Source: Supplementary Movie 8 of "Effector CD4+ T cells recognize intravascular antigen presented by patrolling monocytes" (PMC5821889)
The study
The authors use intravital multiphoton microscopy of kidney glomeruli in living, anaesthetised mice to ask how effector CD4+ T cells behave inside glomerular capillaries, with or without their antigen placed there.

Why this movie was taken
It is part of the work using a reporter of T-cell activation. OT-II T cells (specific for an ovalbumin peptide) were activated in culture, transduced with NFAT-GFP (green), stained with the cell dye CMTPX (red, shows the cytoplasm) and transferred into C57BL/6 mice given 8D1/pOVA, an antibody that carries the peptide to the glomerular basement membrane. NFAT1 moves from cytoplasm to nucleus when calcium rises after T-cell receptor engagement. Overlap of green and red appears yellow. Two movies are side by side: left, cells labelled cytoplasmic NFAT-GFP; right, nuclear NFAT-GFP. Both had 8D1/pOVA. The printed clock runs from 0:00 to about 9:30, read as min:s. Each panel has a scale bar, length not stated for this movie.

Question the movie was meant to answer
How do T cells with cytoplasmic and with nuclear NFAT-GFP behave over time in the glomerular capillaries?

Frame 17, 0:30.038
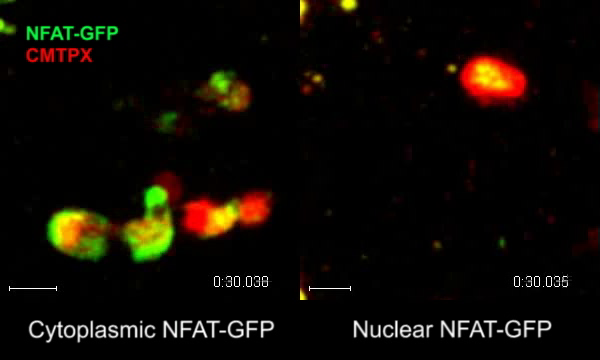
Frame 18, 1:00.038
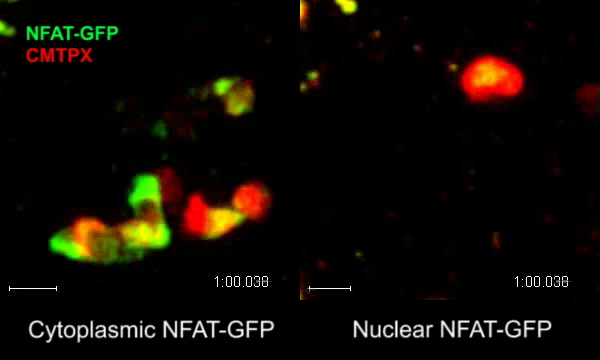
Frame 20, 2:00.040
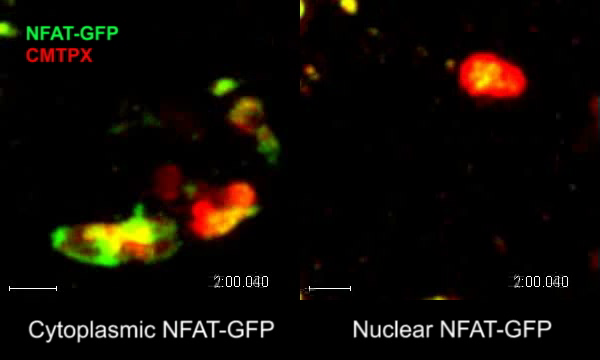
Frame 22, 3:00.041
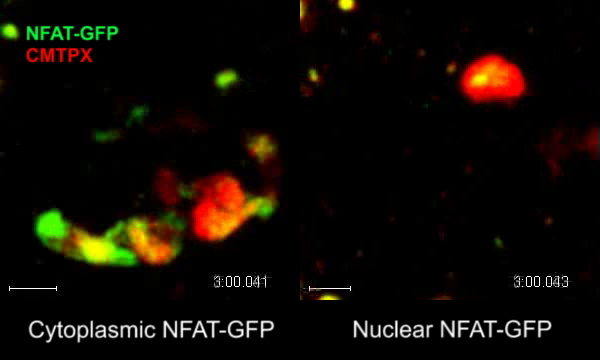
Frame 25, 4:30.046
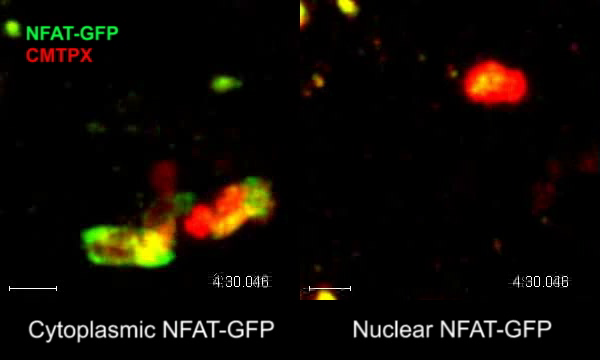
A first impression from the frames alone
Two nominally cytoplasmic labels separate: lobes fill with NFAT-GFP while CMTPX stays in the cell body. Seen: the lobes at 1:00-1:30, 5:30-6:00, 7:00 and 9:30 are nearly pure GFP, while the adjoining body is mixed or CMTPX-rich. This repeats in several places and times, so one chance overlap is unlikely. A freely mixing cytoplasmic dye would be expected to enter with GFP. Inference: much CMTPX may be bound to organelles or slow-moving proteins held in the rear, while NFAT-GFP flows into organelle-poor protrusions or blebs. NFAT-GFP enrichment at the front is a less likely option. Cells with little dye moving under well-dyed cells could also produce it.

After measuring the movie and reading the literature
Two cell labels split in crawling T cells
In one film of T cells crawling in kidney capillaries, small lobes are rich in a green reporter protein and poor in a red "whole-cell" dye, probably because much of that dye sits in grainy material around the nucleus.

The decisive tests, an organelle marker or a free red protein in single crawling cells and the raw z-stacks, cannot be run here. What follows is one field with a few overlapping cells.

T cells carrying a green NFAT reporter and stained with the red dye CMTPX were filmed crawling in kidney capillaries. If both labels filled the cytoplasm evenly, every lobe should have the colour of its cell. It does not. Green-rich lobes appear 26 times in 17 of 20 frames, with red at a median 0.45 of the neighbouring body and green at 1.18. I selected lobes on this ratio, so the numbers describe the effect. Red is low, not absent.

Some measurements count against the first reading. In 5 of 26 instances, mostly the outer left tip, red is about the same as in the zone beside it, which is the nucleus; the contrast there comes mainly from GFP missing from the nucleus. Red and green still correlate positively within bodies. Only 3 of 26 lobes sit on a body separated from the others.

That body at 4:00 gives the cleanest view: both ends are bright green, a GFP-poor hole marks the nucleus, and the red-rich patch lies beside it. Colour misregistration is not the cause.

The paper's static confocal image of these cells shows CMTPX as grains around the nucleus and a green-only rim in one of two green cells, and coarse grains in the other; heavily stained neighbours are mostly filled with red (Supplementary Fig. 3a). One in vivo cell carries a green-only knob (Fig. 4d; apparently the same cell in Supplementary Fig. 3e). The likeliest reading, about 70%, is that much dye is held in perinuclear material while NFAT-GFP follows the cytosol. Organelle binding is inferred. "Held in the rear" is unsupported, since front and rear are unclear.

The main rival is a bright, poorly dyed cell passing over others. Green signal does shift from left to right between 6:00 and 9:30, so some late lobes may belong to another cell. Against this, 0 of 26 lobes contain an enclosed nuclear hole, while 6 of 6 bodies do show one, although my brightness cut and the projection weaken that test.

The paper shows the split without remark. Organelle polarity in crawling leukocytes is known (PMC3428288; PMC12307229). I found no published comparison of this dye with a soluble reporter in migrating T cells, in a limited search. The value is practical: red may not be a full mask of the cytoplasm.

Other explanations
1) A separate GFP-high, dye-poor cell over well-dyed cells: 0.18 as main cause, likelier for individual late lobes. For: 23 of 26 lobes lie in touching clusters (202-384 µm²); summed green moves from left (597 to 74 x10^3) to right (366 to 863) between 6:00 and 9:30, so a bright cell probably moved; the 9:30 lobe looks nearly detached. Against: no enclosed nuclear hole in 26 of 26; the Fig. 4d cell shows the split alone. 2) Active NFAT-GFP enrichment in protrusions: 0.05. For: green exceeds the neighbour in 26 of 26, though selection on green builds this in. Against: neighbours include the GFP-free nucleus and thickness is uncontrolled. 3) Display, optics or timing: 0.07. Contrast settings exaggerate purity; no channel offset found; simultaneous detection is inferred from non-descanned detectors, not stated; the static confocal image shows a split too.

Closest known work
Nearest: PMC5821889 (source; passages and figures opened): same split visible, unremarked; new here is only counting it over time. PMC3428288 (opened, passage): states mitochondria polarise to the T-cell uropod; no CMTPX or GFP comparison in that passage. PMC12307229 (opened, passages): fast leukocytes usually keep centrosome and organelles behind the nucleus and reorder them under confinement; no dye comparison. PMC5614560 (opened, passages): neutrophil pseudopods exclude a utrophin actin probe; different probe and cell. PMC7218056 (opened, passages): review of lymphocyte polarity and organelles. PMC6593614 (opened, one passage): CMFDA labelling, no subcellular detail there. Ten searches found no paper on CMTPX versus a soluble GFP in migrating T cells.

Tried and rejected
Channel offset: none on autofluorescent spots (first attempt failed on a function argument). Repeated frames: none among the data frames. Clipping: lowers rather than creates the lobe ratio. Hole test: 0 of 26 lobes, 6 of 6 bodies, weakened by the brightness cut and projection. Red-drop test: no clear drop in 5 of 26. Right-panel negative: zero lobes but weak. Movie 7: too coarse, single label.

